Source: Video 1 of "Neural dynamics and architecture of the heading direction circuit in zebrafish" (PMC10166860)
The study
The authors image GABAergic neurons in the anterior hindbrain of zebrafish larvae (7–9 days old) on a lightsheet microscope. The head is held in agarose while the tail is free to move. They ask how activity in this region relates to the fish's own swimming.

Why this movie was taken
It shows the raw activity of all detected neurons in one example fish. The fish carries gad1b:Gal4 and UAS:GCaMP6s, so a subset of GABAergic cells expresses the calcium sensor. Each patch is one detected cell region (ROI), shaded by normalised fluorescence change ("norm. dF": black low, white high); uniform grey is background without ROIs. Pink contours outline anterior hindbrain cells the authors selected for analysis. Horizontal view: anterior up, left on the left. Typically about eight planes over 80–100 µm were imaged; the view appears to combine planes (not stated). Printed clock: 0 to 1976 s, about 4 s per distinct frame. No scale bar. Tail movements and any visual stimulus are not shown, and the stimulus condition for this fish is not stated.

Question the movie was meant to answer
How is activity distributed among the outlined cells, and how, if at all, does it change over time compared with the surrounding cells?

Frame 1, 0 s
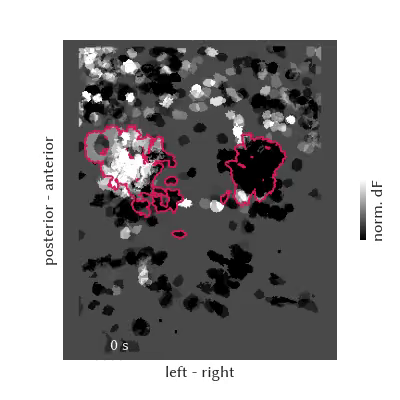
The cells here are GABAergic neurons of the larval anterior hindbrain, which dampen the firing of their targets by releasing GABA. As they fire, calcium enters and GCaMP6s brightens, then fades over roughly a second or more, so each patch reports recent activity rather than single spikes. The fish's head is fixed but its tail can swim, so the experiment can ask whether this population tracks the animal's own movements. In other animals, such as flies, heading circuits hold one localised zone of activity that shifts as the animal turns, with inhibition suppressing the rest. Whether these neurons do something similar has to be judged from how their activity evolves.

At the start, the outlined population is strongly lopsided. Many neurons in the core of the left cluster are highly active together, with intermediate activity toward its anterior and lateral edges, while its medial and posterior members are low. Nearly the whole right cluster is low, apart from a bright cell at its posterior edge. Mutual inhibition could probably produce this opposition, but a single frame cannot show it, and low normalised signal need not mean silence. Outside the outlines, active and quiet cells are intermingled anteriorly, and most posterior cells are quiet, with no comparable left-right split.

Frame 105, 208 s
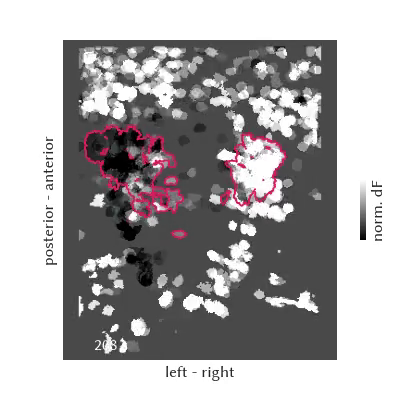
The outlined neurons hold one zone of activity that travels around both clusters, rather than a fixed left-sided bias. From the left core it passes through the anterior ends of both clusters at 16 to 24 s and dominates the right cluster by 32 s. Between 56 and 72 s it crosses the posterior parts of both and returns to the left core, completing a clockwise circuit in little over a minute. From about 84 s it drifts back counterclockwise, through the left core at 104 s to the posterior parts at 136 s and mainly the right at 152 s; it lies posteriorly again from 168 to 192 s and on the right by 208 s. These intermediate positions fit a localised zone moving around a ring-like population, probably with inhibition suppressing cells opposite it, better than the simple left-right opposition I suggested earlier.

Posterior surrounding cells favour the left during most of the clockwise circuit and the right from about 96 s, as the zone drifts counterclockwise. In other larval zebrafish, opposing hindbrain groups bias turns toward their own side [PMC4841782]; these cells may be such a group, supplying the turn signal that moves the zone. At 208 s many anterior and posterior surrounding cells are also active, perhaps through a swim or arousal-related drive, yet much of the left cluster stays low.

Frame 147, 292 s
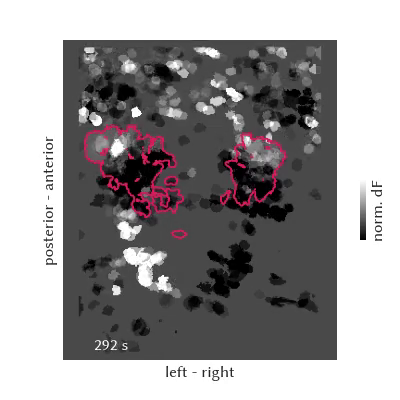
The outlined neurons first carry their zone nearly a full circuit counterclockwise, then reverse it. From the right cluster at 208 s it passes the anterior ends of both clusters at 212 to 216 s and is held by the left anterior cells from 220 to 236 s. It then crosses the left core to the posterior parts of both clusters at 248 s and lies mainly on the right at 264 s. By 272 s it has turned back toward the left core. At 276 s nearly all outlined cells and most surrounding cells become active together, so a strong shared drive, probably a vigorous swim or struggle, briefly masks the opposition. Within 4 to 8 s the pattern returns with the zone farther along clockwise, in the left anterior cells, and by 292 s the anterior ends of both clusters are moderately active while their posterior parts are low.

The burst therefore interrupts the pattern without erasing it, as expected if the population's own inhibition restores a position that the same drive has advanced. Posterior surrounding cells favour the right through the counterclockwise travel, become mixed from about 256 s, and switch strongly to the left by 272 to 276 s, just as the zone reverses. This supports a turn-related signal setting the zone's direction, though tail movements are not shown.

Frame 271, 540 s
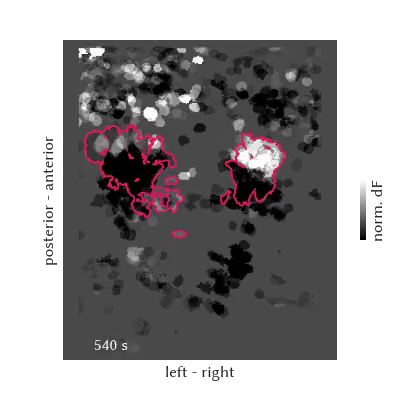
The outlined neurons first hold their zone for more than a minute, then carry it more than once around the population. The left anterior cells stay active without interruption from about 312 to 384 s, with almost the whole right cluster low, a state far outlasting GCaMP6s decay. From 388 s activity passes through the anterior ends of both clusters to the right anterior cells by 404 s, slips back toward the left anterior cells by 432 s, then jumps to the right cluster at 440 s. It crosses the posterior parts at 456 to 460 s, is held in the left core and left anterior cells from about 468 to 508 s, and passes anteriorly to the right anterior cells by 524 s, where it still leads at 540 s. The net travel from 384 s is about one and a quarter clockwise circuits, probably with inhibition suppressing the opposite side.

Posterior surrounding cells favour the left strongly at 392 to 396 s and again at 512 s, as the zone sets off clockwise, and show little bias late in the hold. That supports turn-biasing populations setting the zone's direction. The match is not strict: the same left bias lingers from 292 to 324 s while the zone drifts slightly the other way. Anterior surrounding cells change in scattered patterns without following the circuit.

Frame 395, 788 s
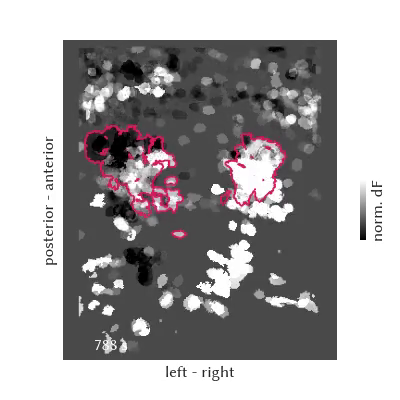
The outlined neurons keep their zone on the anterior side for about 160 s but rock it from side to side, then carry it around to the posterior side. From the right anterior cells at 540 s activity becomes shared with the left by 576 s, returns strongly to the right by 592 to 608 s, crosses to the left anterior cells at 632 to 640 s with the right cluster low, is on the right again at 648 s, and is back on the left from 680 to 696 s. The zone therefore stays within one arc without being still. It then moves rapidly clockwise: both anterior ends share it at 704 s, the right cluster dominates at 716 s, and the posterior parts of both clusters hold it from 744 to 784 s. At 788 s it leans to the right, the start of a counterclockwise move.

Posterior surrounding cells switch sides with most of these swings: left at 576 to 580 s and 704 to 708 s as the zone goes clockwise, right at 624 to 632 s, 688 s and 784 to 788 s as it goes counterclockwise. This repeated match supports turn-related signals as a driver, although a right bias from 728 to 744 s accompanies the last clockwise part. At 788 s many surrounding cells are recruited, probably by vigorous swimming, but the left anterior cells stay low, so a uniform drive is unlikely.

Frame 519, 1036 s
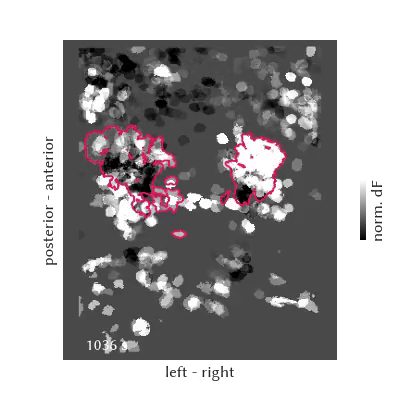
The outlined neurons carry their zone counterclockwise around most of the ring, hold it posteriorly for nearly two minutes, then bring it back clockwise to the anterior side. From 788 s activity narrows to the right anterior cells by 808 s, fades as it passes the anterior side at 820 to 824 s, reappears in the left core at 832 s with the right cluster almost wholly low, and reaches the posterior parts by 840 s. It strengthens over the right cluster at 848 s. At 852 s a nearly global activation sweeps the surroundings, yet the left anterior cells stay comparatively low, so this drive does not fully override the opposition. From about 860 to 972 s activity stays in the posterior parts of both clusters, so persistence is not limited to anterior positions. The zone then moves clockwise through the left core (992 s) and left anterior cells (1020 s) to the right anterior cells by 1036 s, with weaker left activity.

Posterior surrounding cells favour the right throughout the counterclockwise circuit and the left at 992 to 1016 s during the clockwise return, as a turn signal would. Milder biases to the left at 912 s and to the right near 956 s accompany little net movement. Left anterior surrounding cells are strongly active at 872 s and low by 912 s while the zone stays put, so they probably do not set it.

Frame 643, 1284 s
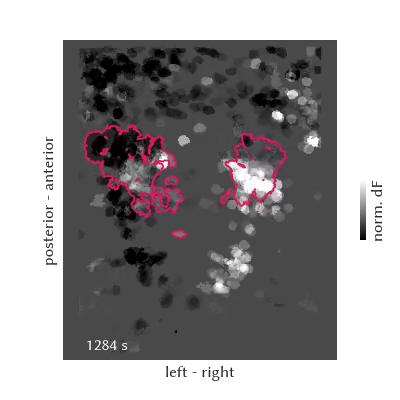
The outlined neurons move their zone in both directions, including a complete clockwise circuit in under a minute. From the right anterior cells at 1036 s it slips back counterclockwise to the left anterior cells by 1056 s and persists there, edging toward the left core by 1152 s, with almost the whole right cluster low. The recruitment seen at 1036 s has collapsed by then, so persistence probably comes from the circuit's own inhibition and other recurrent input rather than a shared drive. From 1164 s activity shifts to the left anterior cells, both anterior ends share it at 1172 to 1176 s, and the right cluster dominates at 1188 s. It crosses the posterior parts at 1200 s and is back in the left core by 1204 to 1208 s. It then reverses, reaching the right cluster by 1228 to 1232 s, drifts back through the posterior side toward the left by 1264 s, and returns to the right posterior cells by 1276 to 1284 s.

The clockwise sweep spans a burst of widespread recruitment at 1184 s, when most of both clusters is active; the zone appears at successive positions before and after it, so the sweep advanced the stored position rather than erasing it. Posterior surrounding cells favour the left from 1164 to 1184 s and the right at 1228 to 1232 s and again from 1276 s, matching the direction of each move and strengthening the turn-signal explanation.

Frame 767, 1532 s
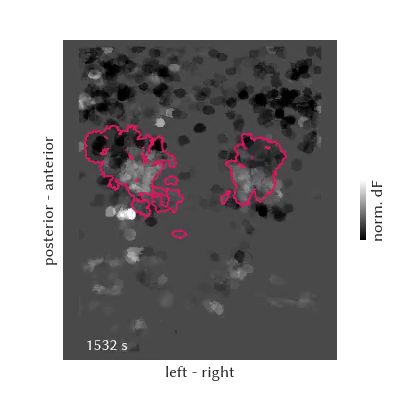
The outlined neurons carry their zone clockwise almost once around the population, then let it fade and drift. From the right posterior cells it first spreads counterclockwise over the right cluster, intense at 1296 s, and weakens there by 1328 s. By 1340 s the posterior parts share it, and from 1344 to 1352 s almost the whole left cluster is intensely active while most of the right falls very low. Activity passes the anterior ends of both clusters at 1356 to 1360 s and settles in the right anterior cells by 1364 to 1368 s, a sweep of nearly a full circuit in about 30 s. The same cells still lead at 1408 s and until about 1430 s, ever more weakly, so the population can keep its position as its amplitude falls. The weak zone then spreads over the right cluster between 1448 and 1524 s and is shared by both posterior parts by 1532 s, suggesting drift or small steps.

Posterior surrounding cells favour the right at 1284 to 1296 s, fitting the counterclockwise start, but the left only mildly near 1344 s despite the fast clockwise sweep, and they favour the left at 1408 s while the zone is still. Turn-related input therefore remains a partial explanation. Left anterior surrounding cells activate strongly at 1448 s while the neighbouring outlined cells stay low, again separating the zone from local drive.

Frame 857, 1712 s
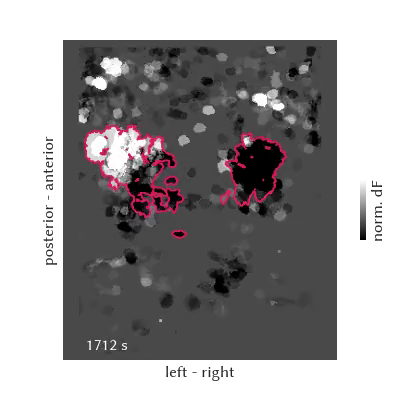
The outlined neurons edge their zone clockwise, then carry it most of the way round in the other direction and hold it. By 1556 to 1560 s activity leans from the shared posterior position into the left core, and at 1592 s it keeps roughly that place while weakening. It then turns back through the posterior side to the right cluster, where it is intense by 1624 s and lingers at lower amplitude until about 1652 s. At 1664 s a broad burst recruits many surrounding cells and parts of both clusters. By 1668 s the anterior ends of both clusters lead, at 1672 to 1676 s activity shifts into the left anterior cells, and by 1680 s the right cluster is very low. The zone thus crosses the anterior side counterclockwise, about half a circuit in some 20 s, with the burst again accompanying the move rather than erasing the zone.

Posterior surrounding cells favour the left at 1544 to 1560 s and the right from 1616 to 1668 s, matching both directions and strengthening the turn-signal idea. The left anterior cells hold the zone from 1680 to 1712 s with little change. Anterior surrounding recruitment has subsided by then, yet the opposition persists, consistent with inhibition within the circuit sustaining it.

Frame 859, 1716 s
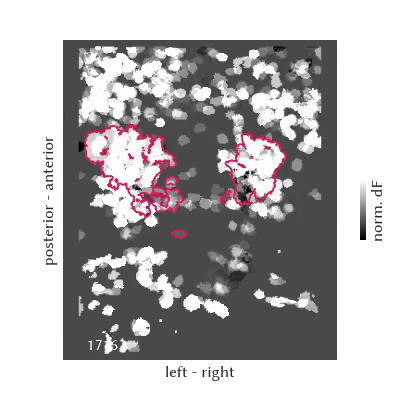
The surrounding population is swept into a sudden, nearly global activation, and the drive masks the outlined neurons' opposition almost completely, as it did at 276 s. Within one 4 s step, most of the right cluster goes from very low to very high, while the left cluster stays active and its core joins in. Anterior cells on both sides and many posterior cells rise together. A vigorous swim or struggle with an arousal-related drive is the likely cause, though brain movement could contribute to so abrupt a brightening.

Unlike the bursts at 852, 1184 and 1664 s, this one arrives while the zone is being held still, so it offers a cleaner test of what a burst does to the stored position. Recruitment is still uneven: some posteromedial cells of the right cluster stay low, and those on the left reach only intermediate levels, so some inhibition may persist. Because most outlined cells are at the top of the display range, a stronger zone could be hidden beneath. Posterior surrounding cells strongly favour the left, which in my turn-signal idea predicts a clockwise shift. Where the zone re-emerges will show whether its position was kept, moved or reset.

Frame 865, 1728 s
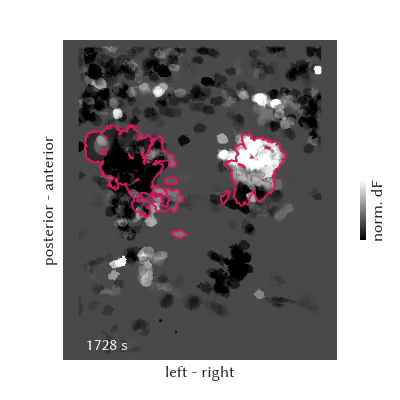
The outlined neurons restore their opposition within about 8 s, but the zone has moved: it emerges in the right cluster, whereas the left anterior cells led before the burst. By 1720 s the left anterior cells are already fading while the right cluster stays high, and by 1724 s the left core is very low. By 1728 s activity has narrowed to the right anterior cells, with posterior members low. Inhibition from the surviving zone probably silences the left cells, so the burst interrupted the opposition only briefly.

The simplest path is clockwise through the anterior side, as predicted by the left bias of the posterior surrounding cells, which persists at 1728 s. Saturation hid the path, however, so a reset to a new position remains possible.

Most anterior surrounding cells fade stepwise to low levels by 1728 s while the right anterior cells stay high. Such selective decay makes brain movement alone an unlikely cause of the burst, and suggests that recurrent interactions hold the zone once the shared drive ends.

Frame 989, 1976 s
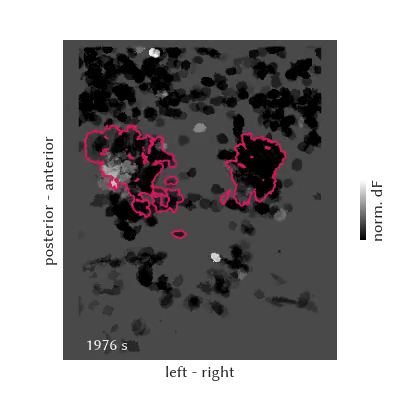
The outlined neurons hold their zone after the burst, lose most of its amplitude, and re-form it on the opposite side of the population. The right anterior cells lead without interruption until about 1836 s, at much lower amplitude and with the surroundings mostly quiet, so the position outlasts the shared drive by nearly two minutes. From about 1844 to 1880 s the zone is too weak to place reliably: faint activity appears in the left core at 1860 s and again in the right anterior cells at 1876 s. The left core leads from about 1888 s and keeps leading to 1976 s, its activity contracting toward the lateral edge while most of the right cluster stays very low. Whether the zone travelled there or the pattern nearly collapsed and re-formed cannot be told.

Posterior surrounding cells favour the left most strongly near 1820 s, while the zone stays in place, and more weakly through 1876 s, so they do not settle the path. Left anterior surrounding cells fire intensely at 1896 s and are quiet by 1976 s without displacing the zone.

Overall, the movie supports a ring-like network, probably sustained by mutual inhibition, that stores a position and updates it in either direction. Whether that position represents heading cannot be judged without the tail movements.

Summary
GABAergic neurons in the outlined clusters behave as one ring-like population spanning both sides of the anterior hindbrain. Some fire together while those at roughly opposite positions are low, probably through mutual inhibition. The active zone travels through neighbouring positions in both directions. It makes a clockwise circuit from the left core and back by about 72 s, nearly a counterclockwise one between 208 and 264 s, a counterclockwise one from 784 to 848 s, and a clockwise one between 1160 and 1208 s. Between moves it can stay put: in the left anterior cells from about 312 to 384 s, posteriorly from 860 to 972 s, and in the right anterior cells from 1728 to about 1836 s, far beyond GCaMP6s decay. Nearly global activations at 276 and 1716 s briefly mask the opposition, which returns within about 8 s at a more clockwise position. The zone fades near 1850 s and ends in the left core, weak but localised. Persistence with movement in both directions fits a network that stores a position and updates it, perhaps through swims.

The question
The movie answers it clearly for the basic pattern. The outlined cells share one localised zone, with low activity roughly opposite, and each cell keeps nearly the same place in the sequence in the first and second halves of the movie. Two patterns of co-activity account for most of their relative activity, about four-fifths; anterior surrounding cells show neither such a simple structure nor a stable order. Posterior surrounding cells instead show a left-right alternation related to the zone's direction. Most paths can be followed at 4 s intervals; those within the 276 and 1716 s bursts and around 1850 s cannot. The outlines were selected in advance, so their distinctiveness is not an independent test. Any link to swimming or heading is not answered.

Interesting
1. Bursts accompany movement of the zone rather than simply erasing it. At 276 and 1184 s it moves clockwise before and after the burst; at 1664 s it moves counterclockwise; at 1716 s it leaves a held position and re-emerges about a third of a circuit clockwise; at 852 s it stays largely posterior. A vigorous swim may both excite the region and update the position. I am confident of the before-and-after positions, but not of the cause. Faster imaging with tail tracking and motion controls would separate update, reset and movement artefact.

2. Posterior surrounding cells predict the zone's direction better than chance. When they strongly favour the left, about four in five 4 s steps are clockwise; when strongly right, about three in four are counterclockwise (correlation about 0.4, above that for randomly time-shifted data). Their bias does not lead the movement, and exceptions occur (292 to 324 s, 1408 s, 1820 s). In other larvae, hindbrain groups bias turns toward their own side [PMC4841782]. If these cells do the same, left turns would move the zone clockwise, opposite to the body, as a heading signal might. I am moderately confident of the correlation and uncertain of the interpretation. Tail bends and one-sided stimulation would test it.

3. Zone amplitude falls while position is nearly kept (1368–1408 s and 1728–1808 s), so arousal or swim vigour may set gain separately from position. I am moderately confident, since the display probably saturates. Unclipped traces compared with swim vigour, and neuromodulator manipulation, would test it.

